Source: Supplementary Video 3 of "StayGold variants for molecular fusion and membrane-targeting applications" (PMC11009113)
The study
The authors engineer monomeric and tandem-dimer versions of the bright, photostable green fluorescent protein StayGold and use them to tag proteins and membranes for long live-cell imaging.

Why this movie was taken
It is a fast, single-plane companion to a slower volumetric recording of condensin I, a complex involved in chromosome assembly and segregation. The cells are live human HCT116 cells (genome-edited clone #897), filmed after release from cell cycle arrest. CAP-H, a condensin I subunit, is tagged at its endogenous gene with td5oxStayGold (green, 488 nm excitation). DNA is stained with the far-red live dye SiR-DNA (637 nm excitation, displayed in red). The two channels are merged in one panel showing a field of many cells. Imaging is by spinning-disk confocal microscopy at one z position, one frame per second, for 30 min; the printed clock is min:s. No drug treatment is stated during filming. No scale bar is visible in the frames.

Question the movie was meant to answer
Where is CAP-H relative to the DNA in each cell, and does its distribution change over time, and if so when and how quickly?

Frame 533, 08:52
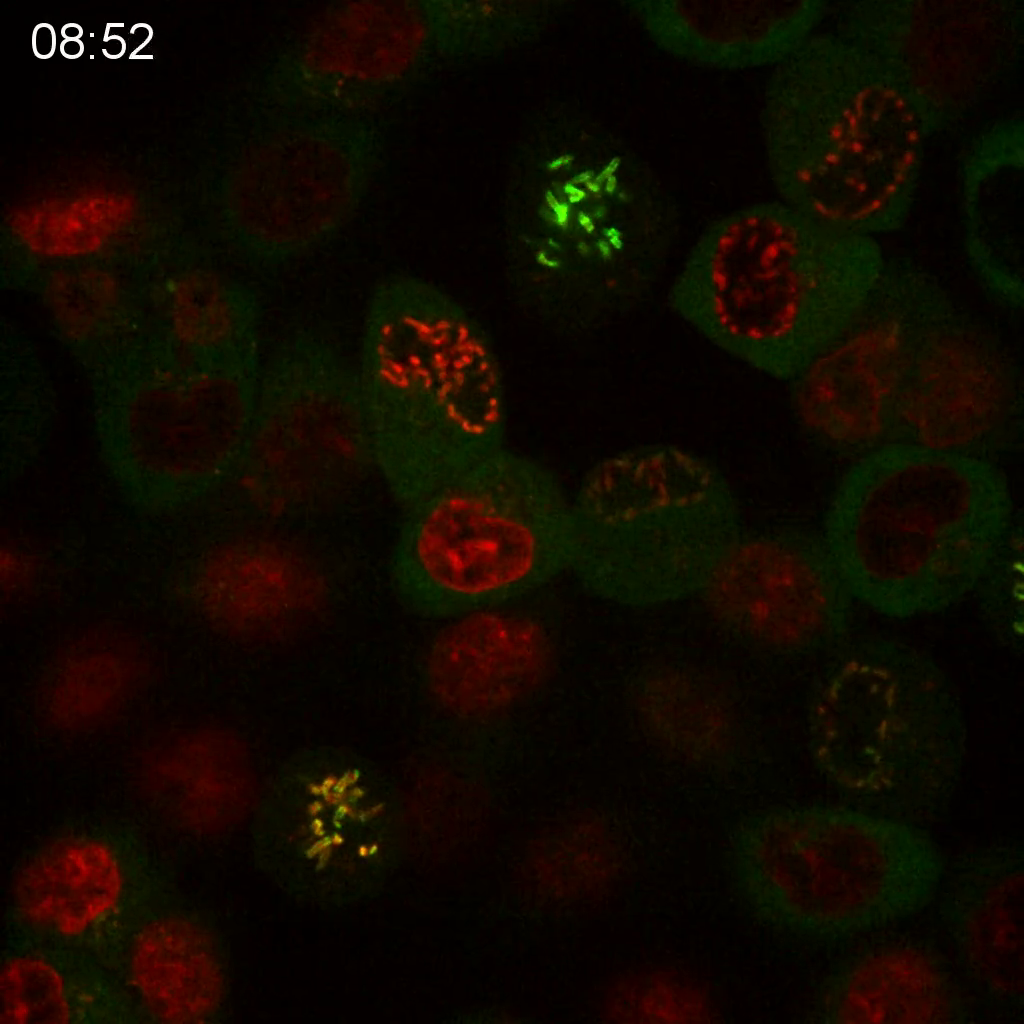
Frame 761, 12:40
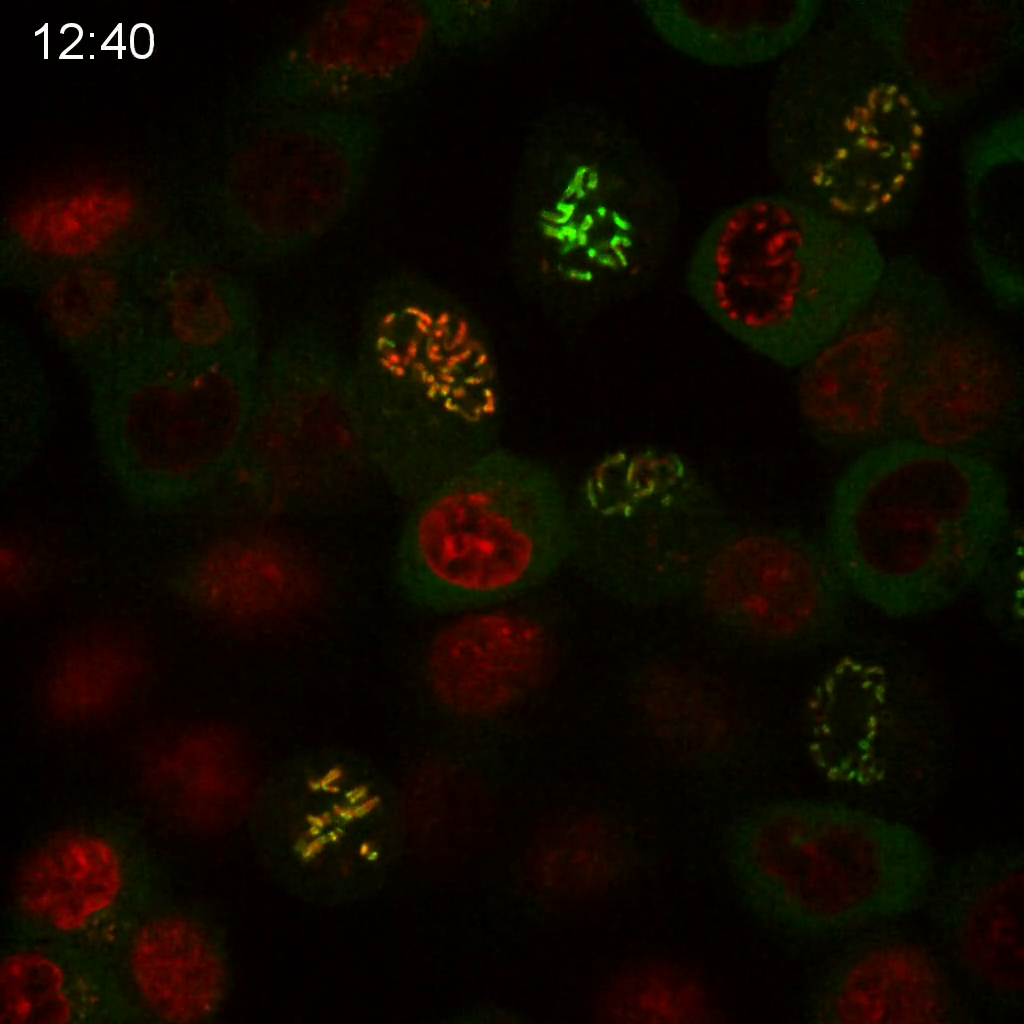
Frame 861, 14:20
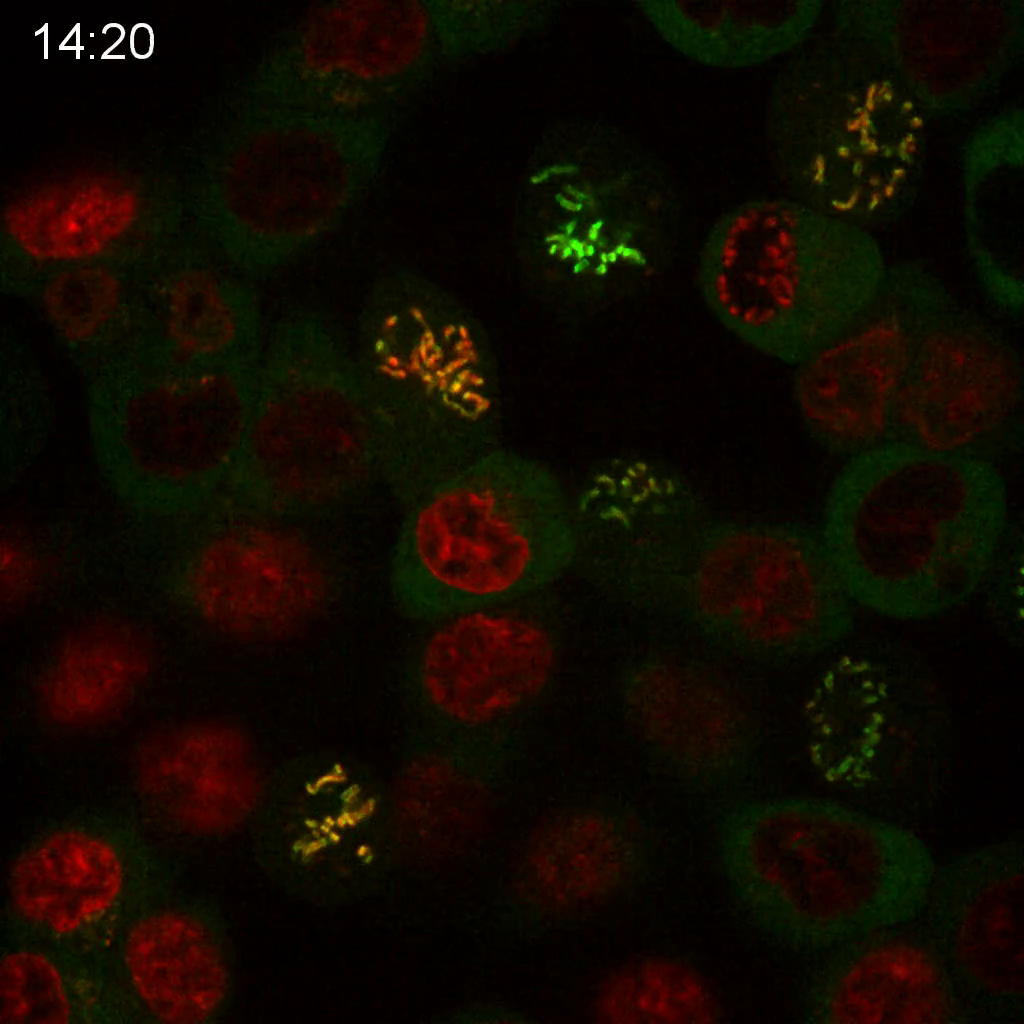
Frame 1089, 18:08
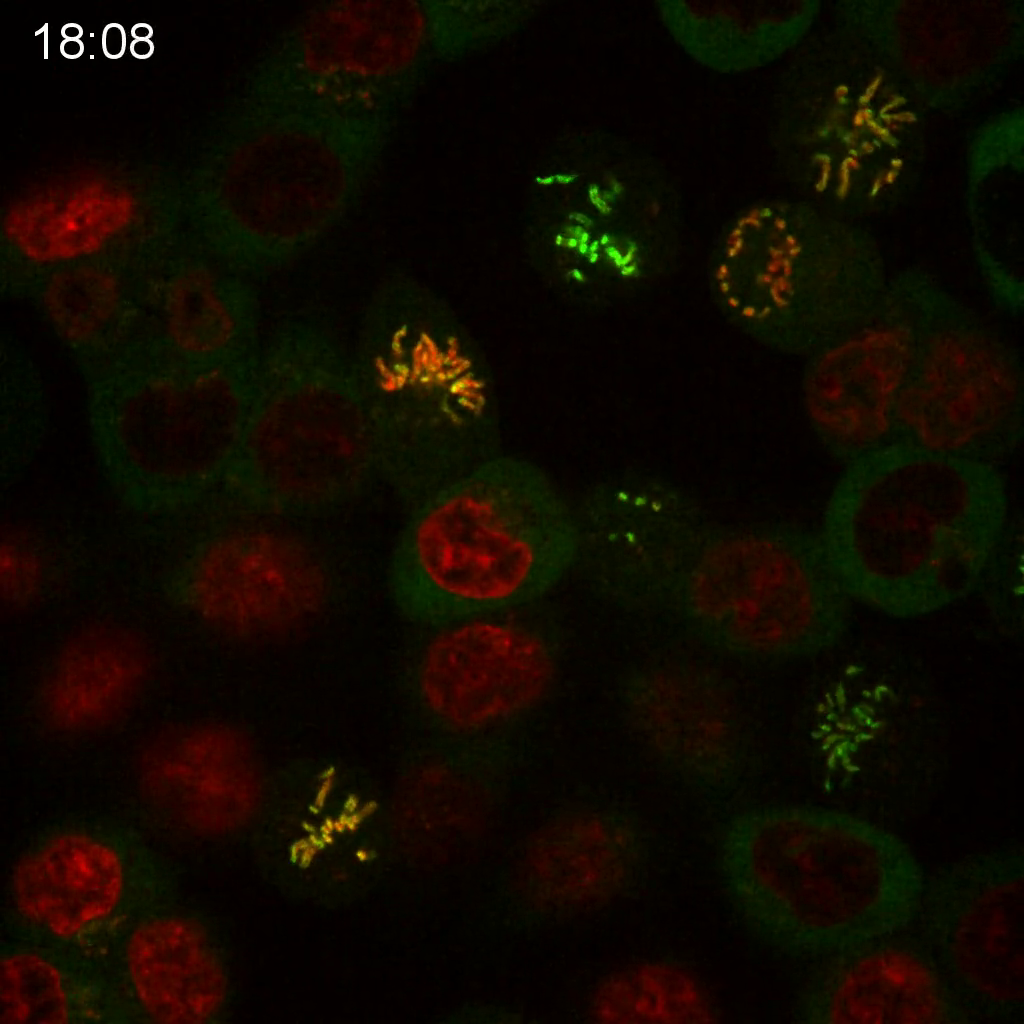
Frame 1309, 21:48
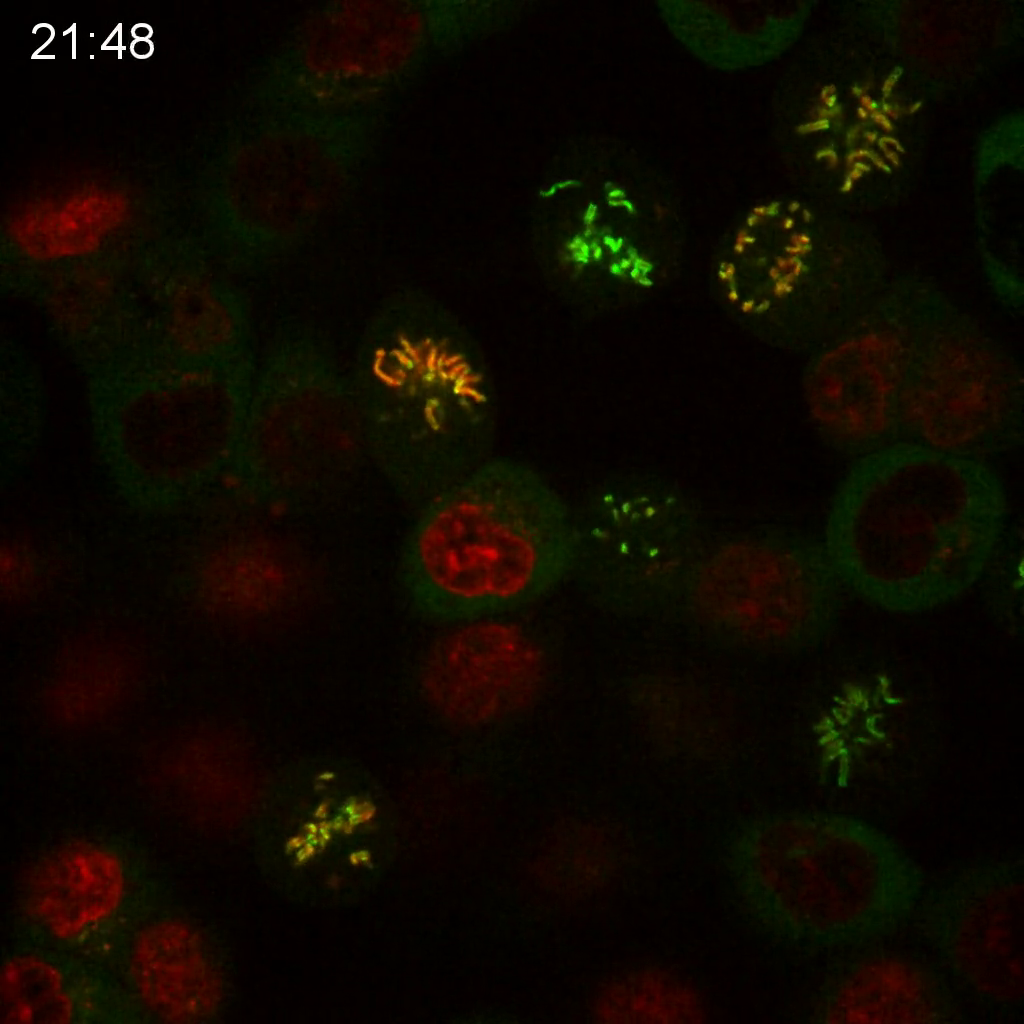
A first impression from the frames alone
Chromosomes keep a hollow, nucleus-shaped shell for about 7-8 minutes after condensin I arrives. In the holdout, CAP-H first rises at about 15:00, yet the coated chromosomes still outline an open nuclear ring at 23:04 and then collapse to a band by 24:56. The lower-right cell (gain from about 06:40, hollow still present near 14:30) and the topmost-right cell (clear gain after 08:00, ring breaking up near 14:20-16:16) keep a shell for similar times, while the small cluster right of centre gathers sooner. If CAP-H entry marked full envelope breakdown, spindle capture might be expected to disturb the shell earlier. One guess is that CAP-H enters through a leaky but mechanically intact envelope or lamina, and that the sudden collapse marks the true structural failure. Slow spindle assembly after the arrest, or dye stress, are alternatives. A two-step sequence, leak and then collapse, would change what CAP-H entry is taken to report.

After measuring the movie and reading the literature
Chromosomes hold nuclear shape minutes after condensin arrives
After the chromosome-building protein condensin I reaches the chromosomes of a dividing human cell, they stay where they were in the old nucleus for about four to six more minutes and then rearrange (seen in five of five cells, weakly in one), which resembles the already known staged opening of the nucleus; what holds them there was not imaged.

The tests that would decide the first reader's mechanism cannot be run: no movie here labels lamin, membrane, actin or tubulin. The one available test of a leak, soluble CAP-H inside the hollow, is ambiguous. Raw brightness reaches cytosolic level 120-200 s after entry in 4 of 4 cells, but after subtracting haze it reaches parity in 0 of 4.

What is seen is a delay. When a cell divides, condensin I waits in the cytoplasm until the nuclear envelope opens. In 5 of 5 cells timed, chromosomes began rearranging 224-376 s after CAP-H reached 10% of its plateau, judged from the DNA channel. Four cells are firm. The topmost is weak: it loosens gradually, by about twofold, and control nuclei fluctuate as much; the detector fired in 1 of 9 control tests. At the strictest threshold 3 of 5 cells keep a lag below 400 s, and the green channel gives a burst in 2 of 5, where rising signal confounds it. Nor is the lull always quieter than prophase: in red it is in 3 of 5 here and 0 of 7 in the stack movie. 'Little added motion, then more' is the fair wording.

The ring is the outline present before entry, bead for bead, not a tilted rosette. '7-8 minutes' describes closure of the slowest ring; rearrangement starts at about 4-6 min. The shell was also contracting up to entry.

In the z-stack movie the automated lag is 4-7 min in 5 of 7 cells. It failed in two: one onset was misplaced, one cell showed no clear rise.

Why the chromosomes wait is untested. A remnant scaffold and a simple wait for microtubules both fit, and synchronisation or dye might lengthen the wait. In other cells the sequence is known. Kinetochores wait a few minutes after envelope breakdown, then move rapidly poleward (PMC13258745). Actomyosin persists on envelope remnants and lamin B1 is substantially intact soon after breakdown (PMC6634967). One HeLa report shows faster gathering.

The source paper pictures the delay in Fig. 4 and Extended Data Fig. 6a and says chromosomes turn green 'within the nucleus', but the passages read give no timing; its supplements add nothing on this. What is left as new is one interval, CAP-H arrival to chromosome rearrangement, in a few HCT116 cells. It is an ordinary case of staged envelope breakdown, with a practical caution: condensin I arrival should not be read as the moment chromosomes are released. CAP-H with lamin B1 and tubulin in 3D would settle the cause.

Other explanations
1. Waiting for microtubules alone, no scaffold (about 25% as sole cause; likely contributes otherwise). For: a few-minute Phase 1 between NEBD and first kinetochore-microtubule contact, then rapid poleward motion (PMC13258745). Not testable here: no tubulin.
2. Tilted prometaphase ring in one plane (<5%). Against: ring is the bead outline already present before entry, and stacks keep the outline. A real rosette appears later in the lower-right cell (about 1289-1481).
3. Arrest, SiR-DNA or light slowing the spindle (not excluded; modifies duration). One HeLa report shows chromosomes on the spindle at 1-2 min. No unsynchronised or undyed control is available.
4. Slow CAP-H binding displacing onset from true permeabilisation: shifts the lag; thresholds alone move onset 40-80 s.
5. Focus, bleaching or compression artefact (<5% for the four firm cells; possible for the topmost cell's size of rise, since controls fluctuate about 2.0-2.4x). Cells in one field burst at their own times.

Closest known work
NEAREST: PMC13258745 (opened, passages; eLife 2026): kinetochores have a Phase 1 of a few minutes after NEBD, then rapid poleward motion; actomyosin stays on envelope remnants 10-15 min. Differs: U2OS, tubulin influx as NEBD, kinetochore tracking.
PMC6634967 (opened, passages; Booth 2019): lamin B1 substantially intact soon after NEBD (citing Georgatos 1997, 'stepwise Lamina disassembly'), chromosomes enclosed by actomyosin on remnants, scatter volume falls mainly in the first 8 min without needing microtubules. Differs: NLS reporter, volume, no condensin.
PMC5832872 (opened, passages): rosette forms after NEBD in HeLa, chromosomes on the nascent spindle at 1-2 min in examples.
PMC6028534 (opened, passages): condensin I gains access at NEBD; not timed against chromosome release.
PMC5974750 (only abstract available): dynein/microtubule-driven tearing.
LEFT AS NEW: only the interval from CAP-H arrival to first chromosome rearrangement, in HCT116.

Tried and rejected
Hull area and radius of gyration as collapse markers: already falling in prophase, noisy. Green decorrelation: burst in 2 of 5 only. MAD threshold: failed on the topmost cell. Video 2 percentile contrast: false onsets as cytosol drains; replaced by chromosome-minus-surround with red decorrelation, which failed in B and G. Solidity in Video 2: uninformative. Haze subtraction: over-corrects the dim lower-right cell and never reaches parity elsewhere. My earlier statement that soluble exchange is largely complete before rearrangement is withdrawn. Literature searches for condensin entry timed against lamina rupture found none, limited to PMC titles and abstracts.

